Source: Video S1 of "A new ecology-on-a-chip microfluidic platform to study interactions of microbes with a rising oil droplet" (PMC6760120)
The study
The authors pin a single crude-oil droplet (Macondo surrogate) between the top (PDMS) and bottom (glass) walls of a microchannel coated to be hydrophilic, and flow bacterial culture past it to imitate a droplet rising through sea water. They film three bacterial isolates separately.

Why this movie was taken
It is the time-lapse for Alcanivorax borkumensis (ATCC 700651), grown in marine broth with pyruvate to OD600 0.4 before flow past the droplet began at about 2 mm/s. Single panel, transmitted light (DIC, 20X objective), no fluorescent marker; grey levels are optical contrast only. The dark round object in the first frame is the oil droplet. Images were recorded every 30 s; the movie file may not keep every image. The printed clock gives time since first exposure to the bacteria, from 0 to 94 h 50 min. Scale bar 100 µm. The flow direction is not marked in the frames.

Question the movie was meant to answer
What, if anything, happens at the droplet surface, to the droplet's shape and in the surrounding fluid during prolonged exposure to flowing bacteria, and when?

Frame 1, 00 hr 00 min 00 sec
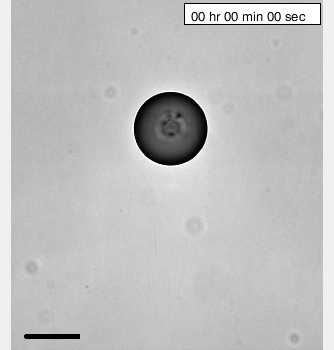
The system is a crude-oil droplet held in a stream of Alcanivorax borkumensis, a non-motile marine bacterium that lives almost entirely on hydrocarbons and a few small organic acids such as pyruvate. In other work, its cells attach to oil, oxidise alkanes with membrane-bound AlkB hydroxylases and cytochrome P450s, and build biofilms on the oil surface. Their glycine-glucolipid biosurfactant stays mostly on the cell surface, where it makes the cells hydrophobic and helps them stick to oil, rather than being released in quantity (PMC10710537). Here the cells arrive grown on pyruvate, so their alkane-degrading enzymes are probably not fully induced, and growth on oil may lag. The flow matters too: it keeps delivering cells, but it also shears the interface and sweeps away loosely held cells and polymer. The experiment asks whether the bacteria can colonise that moving boundary and change the oil's shape or the water around it.

At first exposure the interface is still governed by the oil's own tension: the droplet, about 130 µm across, has a smooth circular outline with no visible coat, aggregates or trailing filaments. The small dark features at its centre probably lie at the pinned contact with the walls or are optical, and cannot be called bacteria. Individual cells are not resolved in the surrounding fluid, so any early attachment of scattered cells would go unseen.

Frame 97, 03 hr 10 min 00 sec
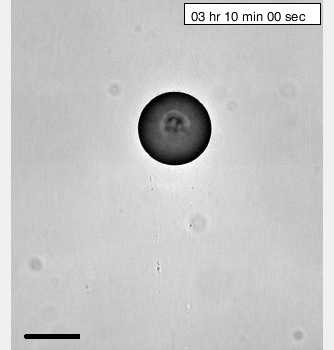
Within the first ten minutes the bacteria have probably begun to spin material off the oil into its wake. Beads and small clumps line up in narrow files on one side of the droplet only, which is presumably downstream. At 2 mm/s, free clumps would cross this region in a fraction of a second, so files that persist from 10 min to 1 h 40 min must be strung on threads too thin to see, probably extracellular polymer carrying cells drawn out by the flow. In the same kind of device, other bacteria spin such threads within tens of minutes; the filaments are far thinner than 1 µm and show only through the cells stuck to them (PMC7062730). Some beads could instead be tiny oil droplets.

The largest clump creeps downstream by roughly 55 µm between 30 min and 1 h 40 min, as if its thread were slowly stretching. By 1 h 50 min the whole file has gone, within ten minutes rather than bead by bead, as expected if a thread snaps or lets go of the oil. New files appear by 2 h 40 min and thin out by 3 h 10 min, so the threads are lost and replaced.

The droplet remains round and about 130 µm across, so tension still sets its shape and no thick coat is visible.

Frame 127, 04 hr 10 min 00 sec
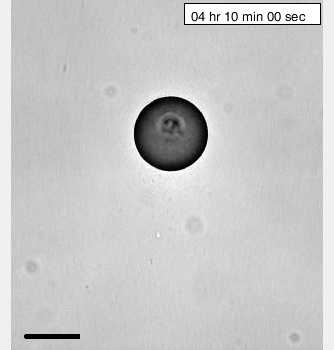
The droplet suddenly begins to lean downstream while a patch of it stays held in place. Relative to the marks around it, its body moves about 7 µm toward the beaded side over this hour, nearly half of that in the first ten minutes and ever more slowly afterwards. The dark inner features barely move and now sit clearly upstream of centre. This supports the earlier guess that they mark the pinned contact with a wall, and that the beaded side is downstream. A fast start that then decays suits a partial release of the contact line, after which the body relaxes toward a new balance between drag and pinning; slowly growing drag alone would not start so sharply. Cells or biosurfactant altering the contact could have loosened it, but a chance slip is equally possible.

The threads keep turning over. Two beaded files trail the droplet at 3 h 20 min, little remains at 3 h 40 min, and one file is prominent at 4 h before almost vanishing by 4 h 10 min. Material probably gathers on the oil, is drawn out, then breaks away within about ten minutes. The outline stays essentially round, so interfacial tension still dominates.

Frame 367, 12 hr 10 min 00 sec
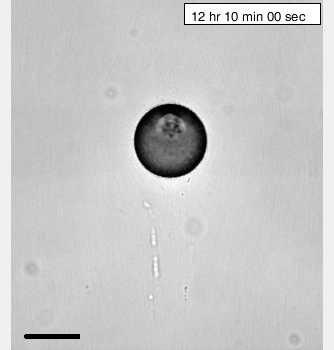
The droplet keeps leaning downstream against its pinned patch, then nearly settles. Relative to marks in the channel, its body advances roughly 10 µm while the inner features stay put, now close to the upstream edge; that differential movement makes a simple optical shift unlikely. Most of the lean occurs by about 6 h 50 min and then slows, as if drag and pinning were approaching a new balance. Growing drag from bacterial material, or biosurfactant and cells softening the interface, could have tipped it; the frames cannot separate these.

Shedding continues but remains intermittent. A file spans the wake at 5 h 30 min, almost nothing trails at 9 h 30 min, and at 12 h 10 min two files hang from opposite flanks, one carrying beaded segments about 40 µm long. These are probably larger clumps of cells and polymer stretched along threads. Tiny specks appear at the upstream pole from about 8 h, possibly attached cells. The outline stays round and about 130 µm across, so interfacial tension still dominates and no thick coat is visible.

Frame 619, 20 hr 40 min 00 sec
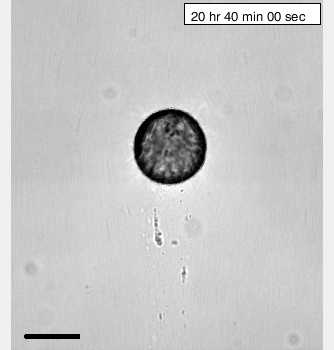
The bacteria are probably now assembling a film on the oil. The droplet's face, smooth at 12 h 10 min, turns faintly granular by about 15 to 16 h and is mottled by 17 h 50 min. By 20 h 40 min it carries coarse patches, with streaks fanning toward the downstream rim and along the flanks. A gradual onset after many hours suits attached cells that have induced alkane oxidation, are multiplying and are embedding themselves in polymer; the coarsening and streaks may be folds or ridges as flow drags this layer rearward. A skin of weathered oil components or fine emulsified water could also roughen the optics, and individual cells are not resolved.

The lean had not settled as I suggested: the body advances about another 10 µm while the pinned features stay put, consistent with added drag or weaker pinning.

The oil surface now shows itself as the source of shed material. At 16 h 20 min, with the wake otherwise almost empty, a small clump sits on the rear rim; it then slides only about 100 µm downstream by 20 h. Free in the flow it would be gone in a fraction of a second, so it is tethered to the oil or dragging on a wall. Files with dense clumps return around it by 20 h 40 min. The outline stays nearly round, so any film does not yet override interfacial tension.

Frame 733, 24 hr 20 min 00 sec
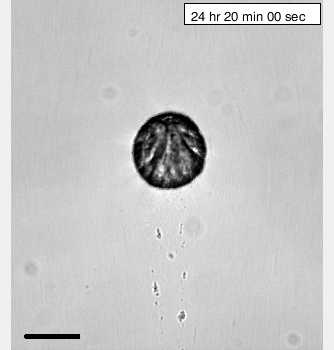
The film on the oil now behaves less like scattered patches and more like a continuous, solid-like skin that is buckling. Its mottling sharpens into streaks by 22 h 30 min, and from 23 h 10 min to 24 h 20 min these deepen into long folds fanning from the pinned upstream area toward the rear and flanks. Flow probably pulls the skin rearward while the pinning holds it, so it stretches along the flow and wrinkles crosswise. Bacterial growth and polymer could add compression; in other work, *A. borkumensis* biofilms buckle oil interfaces. A weathered-oil skin could also fold.

The skin is beginning to compete with interfacial tension: the outline becomes slightly uneven at the flanks, and the droplet lengthens by a few micrometres as it leans further.

At 22 h 30 min and 23 h 10 min a beaded thread reaches back to the rear flank, supporting the oil surface as its source. A midline clump creeps only about 25 µm, so it must be tethered or stuck to a wall.

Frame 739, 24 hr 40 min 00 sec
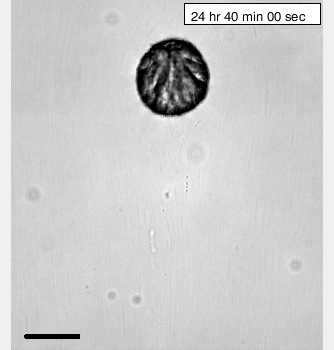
The film-coated droplet holds its place in the channel: its apparent jump of about 130 µm against the stream is a shift of the field of view, because out-of-focus marks on the channel move with it by the same amount. The droplet keeps its size and slight elongation, and the lean barely changes.

The long folds fanning from the pinned upstream area persist through this shift with only small changes in contrast. That persistence suits a skin with some solid-like stiffness, probably cells bound in polymer, although a weathered-oil skin could also hold folds.

Shedding goes through another loss. Two clump-bearing files still trail the oil at 24 h 30 min, but by 24 h 40 min only a short row of beads and a faint segment remain, so most threads probably broke or were swept away, possibly helped by a disturbance during repositioning. If the small midline clump is the same one, it held still at first and then slipped about 25 µm downstream, as a weak tether or wall attachment would allow.

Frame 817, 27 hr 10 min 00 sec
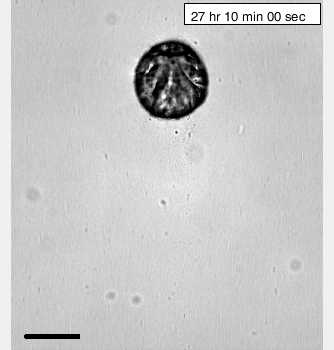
The skin on the oil keeps its fold pattern for two and a half hours while slowly being reworked, which strengthens the case for a cohesive layer rather than loose cells. The main folds persist, but the crease on one flank narrows and sharpens. The point where the folds converge also retreats several micrometres from the upstream pole, leaving a broader dark, granular cap. Drag is probably pulling the skin rearward and tightening its folds; bacterial growth may add compression, though these frames cannot separate the two or exclude a weathered-oil skin.

The body advances only about 4 µm, and the rear flank flattens slightly, so the skin mildly distorts a droplet still shaped mostly by interfacial tension.

Shedding resumes after the earlier loss: heavy clumps trail in two files at 26 h 20 min, but only scattered beads remain by 27 h 10 min. Specks also appear across the whole field, strongly at 25 h 20 min and weakly at 27 h 10 min, and are absent in between. Because they come and go everywhere at once, they are probably suspended cells or clumps from the culture, sharp only when the flow briefly slackens, rather than material shed by this droplet or stuck to the walls.

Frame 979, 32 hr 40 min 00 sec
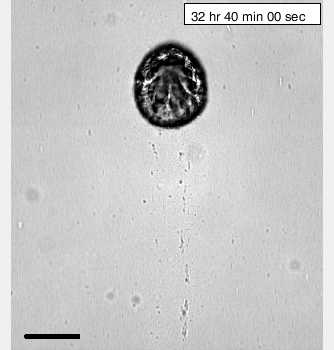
The coated droplet is now being stretched along the flow, so the skin and drag are competing more effectively with interfacial tension. Over five and a half hours the rear advances steadily by about 16 µm, while the upstream pole moves only about 2 µm. The droplet lengthens from about 142 to 156 µm with almost no change in width, becoming egg-shaped. A stiffening layer of cells and polymer, surfactant-lowered tension, or both could allow this; a weathered-oil skin remains possible.

The fold fan keeps its overall pattern but slides downstream by nearly 20 µm, roughly matching the rear. Its convergence is therefore not the fixed anchor I proposed, unless the wall contact itself is slipping. Fine creases spread over the upstream cap and flanks, perhaps where newer film wrinkles behind the displaced skin.

Shedding recovers from almost nothing at 28 h 10 min to two files by 30 h 50 min, then varies. At 32 h 40 min one extends more than 350 µm. Specks fill the whole field in that frame, as they also did near 28 h 20 min and 30 h 10 min; they again suggest that the flow has slackened for a moment, not that the culture has become richer in clumps.

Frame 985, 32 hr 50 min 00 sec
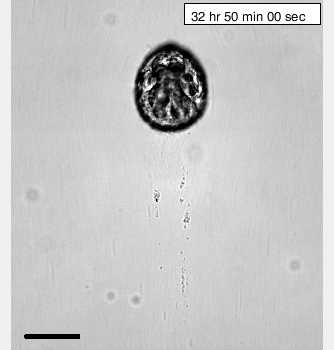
The coated droplet abruptly yields to the flow. Its rear moves 6 to 7 µm downstream in ten minutes, nearly half of what it gained in the previous five and a half hours and the largest single step so far. The upstream pole stays in place and sharpens into a blunt point, so the oil is probably still held there while drag pulls on the rest. The droplet reaches about 165 µm long with no clear change in width.

The skin reorganises as it stretches: the central fold forks, the arched front of the fan breaks up, and rounded dark pockets open between creases on one flank. A cohesive bacterial film may have slipped or partly torn, exposing weaker interface, although a weathered-oil skin could do the same.

Returning flow is a plausible trigger. The scattered specks that marked slack flow ten minutes earlier have vanished and faint streamwise streaks are back, so the droplet was probably reloaded within this interval. Similar speck-filled frames came and went several times in the previous eight hours without a step of this size, so a flow surge alone is not enough; the skin or the wall contact must already have been close to giving way. The wake nearest the oil is almost empty, with clumps only farther downstream, consistent with threads lost from the rear.

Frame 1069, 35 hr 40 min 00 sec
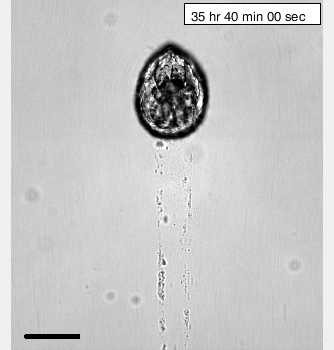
The coated droplet keeps yielding after its abrupt stretch, first in a second, smaller step and then by steady creep. Specks marking slack flow return at 33 h 10 min and 33 h 20 min, and as they clear by 33 h 30 min the rear jumps another 4 µm or so. Two steps, each as the flow seems to pick up again, make sudden reloading a likely trigger; the creep between and after them needs a skin or wall contact that goes on giving way under steady drag. Over the whole interval the rear moves about 15 µm while the upstream pole stays in place and narrows to a conical tip by about 34 h 40 min. At about 176 µm long and nearly unchanged in width, the oil is now teardrop-shaped: drag is pulling against a held tip, probably aided by a stiff skin of cells and polymer, surfactant-lowered tension, or both.

The skin slides rearward. The dark arch behind the cap shifts about 24 µm, the flank pockets close, and long creases run along the flow through the cap and flanks, as in a film under tension.

Shedding recovers strongly. Two files reach back to the rear and by 35 h 40 min extend over 370 µm. They carry darker, compact bodies, including one just behind the oil; these may be dense cell clumps or tiny oil droplets wrapped in polymer.

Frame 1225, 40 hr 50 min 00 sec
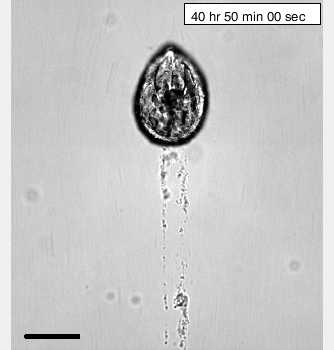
The skin-covered droplet keeps stretching, but more slowly. Over about five hours its rear creeps roughly 12 µm downstream while the upstream tip stays held, bringing it to near 187 µm long with little change in width. Slow, continuous creep suits a viscoelastic film of cells and polymer yielding under drag, perhaps with surfactant-lowered tension; a weathered-oil skin remains possible.

The skin moves at least as far as the rear: the dark arch slides about 20 µm, and the creases ahead of it lengthen along the flow while their pattern survives. Beneath the tip the face turns brighter and smoother, perhaps where film is thinned or newly formed.

Shed material converges as it leaves the oil. The two files close from about 50 to 35 µm apart although the rear itself stays blunt, so their attachment points have probably moved inward with the sliding skin or are being drawn together by polymer between them. By 40 h material does bridge them just behind the oil. A clump bulging from the rear rim at 36 h 30 min supports the skin as its source. Threads now carry clumps about 20 µm across, consistent with pieces of film being peeled away.

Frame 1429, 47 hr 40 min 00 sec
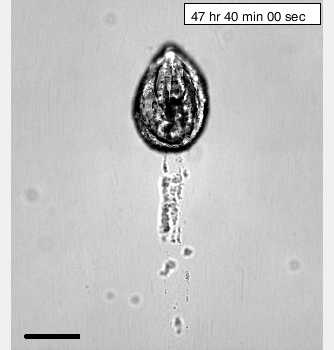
The oil keeps stretching, but more slowly, while its wake becomes a persistent streamer. The rear moves about 10 µm in nearly seven hours, against 13 µm in the previous five, and the upstream tip stays held with little change in width. The skin still slides rearward: long creases now run from the tip toward the rear, consistent with a viscoelastic film under sustained tension.

The two files draw closer and thicken into dense bands reaching about 160 µm behind the oil. The clump bridging them creeps only about 40 µm downstream, so it must be tethered or touching a wall. This corrects my picture of uniformly rapid turnover: some shed material now lasts for hours, probably as cohesive cells and polymer. Skin fed into the wake, captured cells or growth within the streamer could thicken it. By 47 h 40 min thin strands join the bands to the oil, while farther clumps stay aligned but separated, suggesting the distal files have partly broken.

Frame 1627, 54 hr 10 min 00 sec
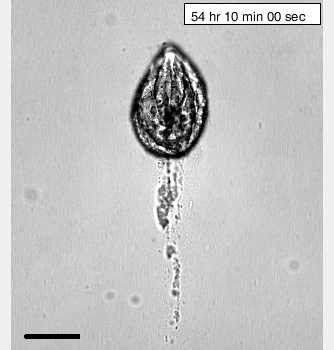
The oil keeps yielding at about its recent pace while its streamer pulls together into a cohesive, elastic-looking body. The rear advances roughly 10 µm in six and a half hours, with the tip still held, bringing the droplet to about 210 µm long at nearly unchanged width. The skin's long creases persist, still suggesting a film under tension.

Behind it, the two dense bands merge into one compact mass: its upstream end drifts downstream as its far end retracts, and the clump beyond it moves about 28 µm back toward the oil. Flow alone cannot do that, so polymer threads are probably recoiling or coiling, perhaps as drag redistributes among strands. A clump on the neighbouring file instead slides about 70 µm downstream, so the strands carry load separately.

From 52 h, a beaded thread spans the gaps in the distal file, and by 54 h 10 min several strands leave the rear, supporting continued supply from the skin; capture of passing cells could also contribute.

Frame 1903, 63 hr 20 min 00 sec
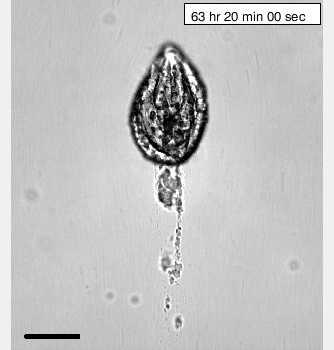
The streamer is being drawn back onto the oil against the flow, which strengthens the case for elastic polymer strands linking shed bacterial material to the skin. Dark strands hold the compact mass about 45 µm behind the rear until about 57 h. The strands then shorten, and the mass's far end retracts steadily, by about 35 µm, until the mass nearly touches the oil at 63 h 20 min. The advancing rear closes only about 12 µm of the gap. Recoiling or coiling polymer probably does the rest, perhaps helped by slower, sheltered flow behind the droplet.

The next clump instead drifts about 20 µm downstream, so its link to the mass has probably broken or gone slack. The distal file thins to isolated clumps, while a beaded thread re-forms along one side, so supply continues.

The droplet creeps slightly more slowly, reaching about 222 µm long at nearly unchanged width with its tip held. An oblique crease sharpens near the rear, suggesting the skin is still folding there as strands pull on it, though a weathered-oil skin remains possible.

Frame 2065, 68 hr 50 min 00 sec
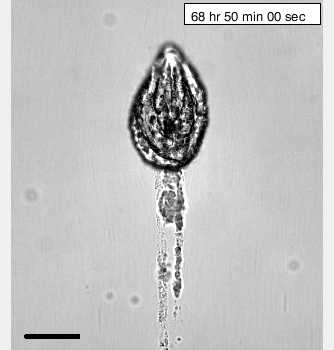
The streamer now behaves openly like elastic material: it shortens each time the flow slackens and is drawn out again afterwards. Specks fill the field at 67 h 10 min, 67 h 50 min, 68 h 30 min and 69 h, probably marking brief slow flow, and in each of these frames one file's end lies closer to the oil than just before, by up to 20 to 25 µm; it lengthens again over the following tens of minutes. Repeated shortening and reloading is hard to explain by breakage and regrowth, and fits polymer strands bearing load under drag.

The compact mass behind the oil, which had been drawing back, now yields to the flow. Its far end barely shifts until 67 h 50 min while the advancing rear closes in on it. By 68 h 50 min it has slipped about 25 µm downstream, with paler, strand-bordered material filling the new gap. That material is probably film freshly drawn off the skin, or part of the mass pulled out. Repeated loading may have worked the mass loose.

Supply continues: the file thickens, and a second, sparse at 66 h, reaches over 300 µm behind the oil. The tip stays held as the droplet lengthens to about 231 µm, and the skin's creases persist, so its slow yielding continues.

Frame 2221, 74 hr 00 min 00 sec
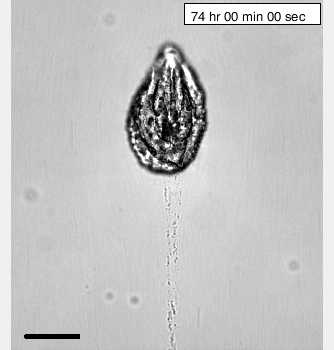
The compact mass behind the oil breaks loose, ending the long-lived streamer while the skin-covered droplet stays stretched. At 69 h 20 min, when specks again mark slack flow, the mass draws back about 10 µm toward the oil; by 69 h 30 min the flow has picked up and a gap separates the mass from the rear, so its tether probably failed on reloading. The mass then slides roughly 160 µm between 69 h 40 min and 70 h 30 min and is gone by 71 h 10 min. Its paler upstream portion travels with it as a second lobe, so polymer probably bound the cells into one cohesive piece. It moves far slower than free flow, suggesting a yielding tether or dragging along a wall.

Shedding returns to sparse, intermittent beads. Clumps gather in the files by 73 h 10 min, but only fine strands remain at 74 h, so supply continues without yet rebuilding a mass.

The droplet does not spring back when the mass is lost: its tip stays held, its creases persist, and it lengthens slightly to about 238 µm. Pull from the mass was therefore not essential to the stretch; flow drag on the oil and its skin, probably with lowered interfacial tension, seems sufficient.

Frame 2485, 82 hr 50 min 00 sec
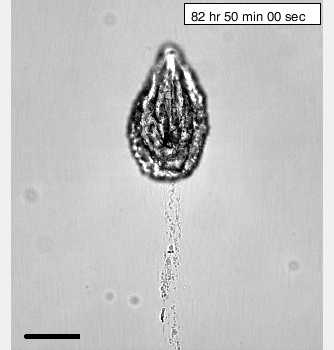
The skin-covered oil keeps creeping downstream at about the pace it had before the compact mass broke away, or slightly faster, supporting the view that flow drag on the droplet itself is sufficient. The rear advances about 12 to 15 µm in nearly nine hours without a jump while the tip stays held, and the droplet reaches about 250 µm long with little change in width.

The skin slides rearward somewhat faster than the rear: the dark central patch where the long folds end moves about 20 µm. Behind it, the oblique crease turns more crosswise as the rear flattens and the flanks become more angular. The film is probably stretched near the tip and crowded against the rear, stiff enough to hold corners that tension alone would round off; a weathered-oil skin remains possible.

Shedding now runs in cycles of slow build-up and sudden loss. Strands thicken until about 77 h, then the whole wake is swept bare by 77 h 50 min; it rebuilds, and is swept bare again by 80 h 40 min. Two files return by 82 h 50 min with dark, compact clumps, probably cells bound in polymer. Loss of every strand together suggests they are joined or anchored on a common piece of film.

Specks across the field at 79 h 50 min again suggest slack flow. The rear then lies about 1 µm upstream of its position just before and after, so a little of the stretch is elastic or held by drag from moment to moment, while nearly all of it is kept.

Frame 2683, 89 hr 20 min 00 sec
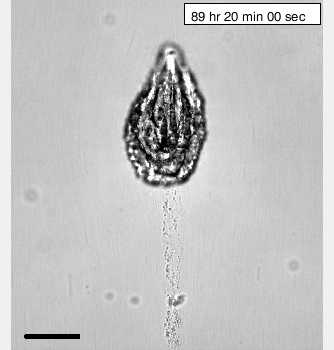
The skin-covered oil keeps yielding at its recent rate, and it now also swings slightly about its held tip. The rear creeps about 8 µm downstream in six and a half hours, taking the droplet to about 259 µm long. Between 87 h 10 min and 88 h 20 min the body shifts about 4 µm sideways while the tip and channel marks stay put, perhaps because drag or wall contact became uneven. The flanks just behind the tip draw in to a slight neck, consistent with tension concentrating there. The central patch and folds travel with the rear, so the skin largely moves with the oil.

Shedding stops and restarts: two broad files at 85 h are gone by 86 h 10 min, then sparse beads return and thicken. One clump, if it is the same one, slips about 25 µm, then stays and enlarges to about 30 µm, probably by catching cells and polymer on a tethered strand.

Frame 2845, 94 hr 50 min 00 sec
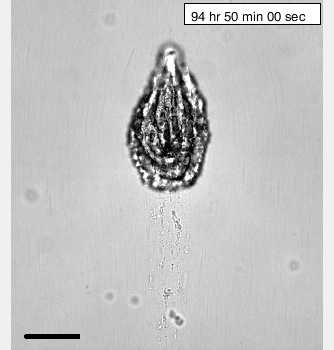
The skin-covered oil ends the experiment still yielding, not at equilibrium. Its rear creeps another 9 to 10 µm while the tip stays held, bringing it to about 268 µm long and 150 µm wide. The folds and central patch travel with the rear, consistent with a cohesive film. The body also wavers sideways by a few micrometres, so the earlier swing now looks like reversible rocking about the tip rather than lasting reorientation.

Shedding goes through one more cycle. The files stay dense until 93 h 50 min, are almost entirely swept away by 94 h, and have partly rebuilt by 94 h 50 min as sparse strands spread over a wider wake. The strongest burst of whole-field specks comes at 93 h 30 min, so a pause and return of flow may have helped to break them. The large clump slips about 30 µm, mostly by 92 h 10 min, then stays in place through the sweep that removes the files around it, so wall attachment is now more likely than a beaded tether.

The droplet's projected area has roughly doubled since the start. If no oil was added, its average thickness must have fallen by about half as it stretched, with some contribution from film; oil consumption cannot be read from this outline.

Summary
A pinned crude-oil droplet exposed to flowing *Alcanivorax borkumensis* probably became a substrate for a cohesive bacterial film that flow pulled rearward, folded and shed. Beaded files, probably polymer threads carrying cells, trailed the oil by 10 min and came and went throughout, often lost all together within ten minutes after building up for hours. The 130 µm droplet began to lean downstream abruptly at about 3 h and stayed round while it did so. Its surface became granular by 15 to 16 h, mottled by about 18 h and deeply folded by 23 to 24 h, suggesting a solid-like skin. From 27 h the droplet lengthened clearly; its rear jumped 6 to 7 µm between 32 h 40 min and 32 h 50 min and another 4 µm at about 33 h 30 min, and it was a teardrop by about 35 h. It then crept downstream from a held tip, reaching 268 µm long at 94 h 50 min with its projected area roughly doubled. A dense streamer built from about 41 h, compacted and drew back toward the oil by 63 h, then broke away around 69 h 30 min to 71 h. Drag, pinning, film mechanics and probably surfactant-lowered tension together set the shape; bacterial growth and oil consumption were not measured.

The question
The movie clearly answers what happens and when, but only partly why. At the surface, a smooth interface (0 h) becomes mottled by about 18 h and folded by 24 h 20 min. The round droplet becomes egg-shaped by 32 h 40 min, a teardrop by 35 h 40 min and a long, narrow-necked body by 94 h 50 min. In the surrounding fluid, intermittent beaded threads appear by 10 min, and a dense streamer persists from about 47 to 70 h (63 h 20 min shows it best). A clump seen leaving the rear rim at 16 h 20 min and thin connecting strands point to the oil surface as a source. In the companion movies, droplets exposed to *Marinobacter* (about 19 h) and *Pseudomonas* (about 31 h) gather thick coats or broad tails but stay nearly round, so pinned oil in a bacterial flow does not fold and stretch by 31 h as a matter of course; those cultures differ in more than species. Without fluorescence, a cell-free control or tension measurements, the film's bacterial identity and the causes of stretching remain inferred.

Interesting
First, the streamer behaves elastically. Its mass retracted upstream by about 35 µm between 57 and 63 h, and from 67 to 69 h one file shortened by up to 20 to 25 µm whenever whole-field specks marked slack flow, then lengthened again. I am confident of the movements and fairly confident of load-bearing polymer strands as the cause. Particle tracking during stepped flow, with DNA, polysaccharide and protein stains and DNase or protease treatment, would test it.

Second, the droplet's stretch is almost all retained. In slack-flow frames after 40 h the rear draws back by only about 0.7 µm while the tip and flanks stay put, and losing the streamer mass caused no spring-back. Both large steps, at 32 h 50 min and 33 h 30 min, came as flow seemed to return, yet many other slack periods produced no step. The film or wall contact may yield plastically when reloaded near its limit; confidence is moderate. In other work, *Pseudomonas aeruginosa* PAO1 forms an elastic, wrinkling film on hexadecane within 24 h (PMC5736630). Stopping flow for longer, logging pressure and measuring interfacial rheology would help, alongside cell-free and surfactant-only controls.

Third, threads appeared about 15 h before any visible film, although the cells were grown on pyruvate. Attachment and polymer release may precede alkane-driven growth; in related experiments threads formed early with live bacteria but not with sterile beads or with extracted polymer alone (PMC7062730). Timing is certain, composition uncertain. An *alkB* reporter, polymer stains, and killed or alkane-pregrown cells would distinguish adhesion from induced oil metabolism.

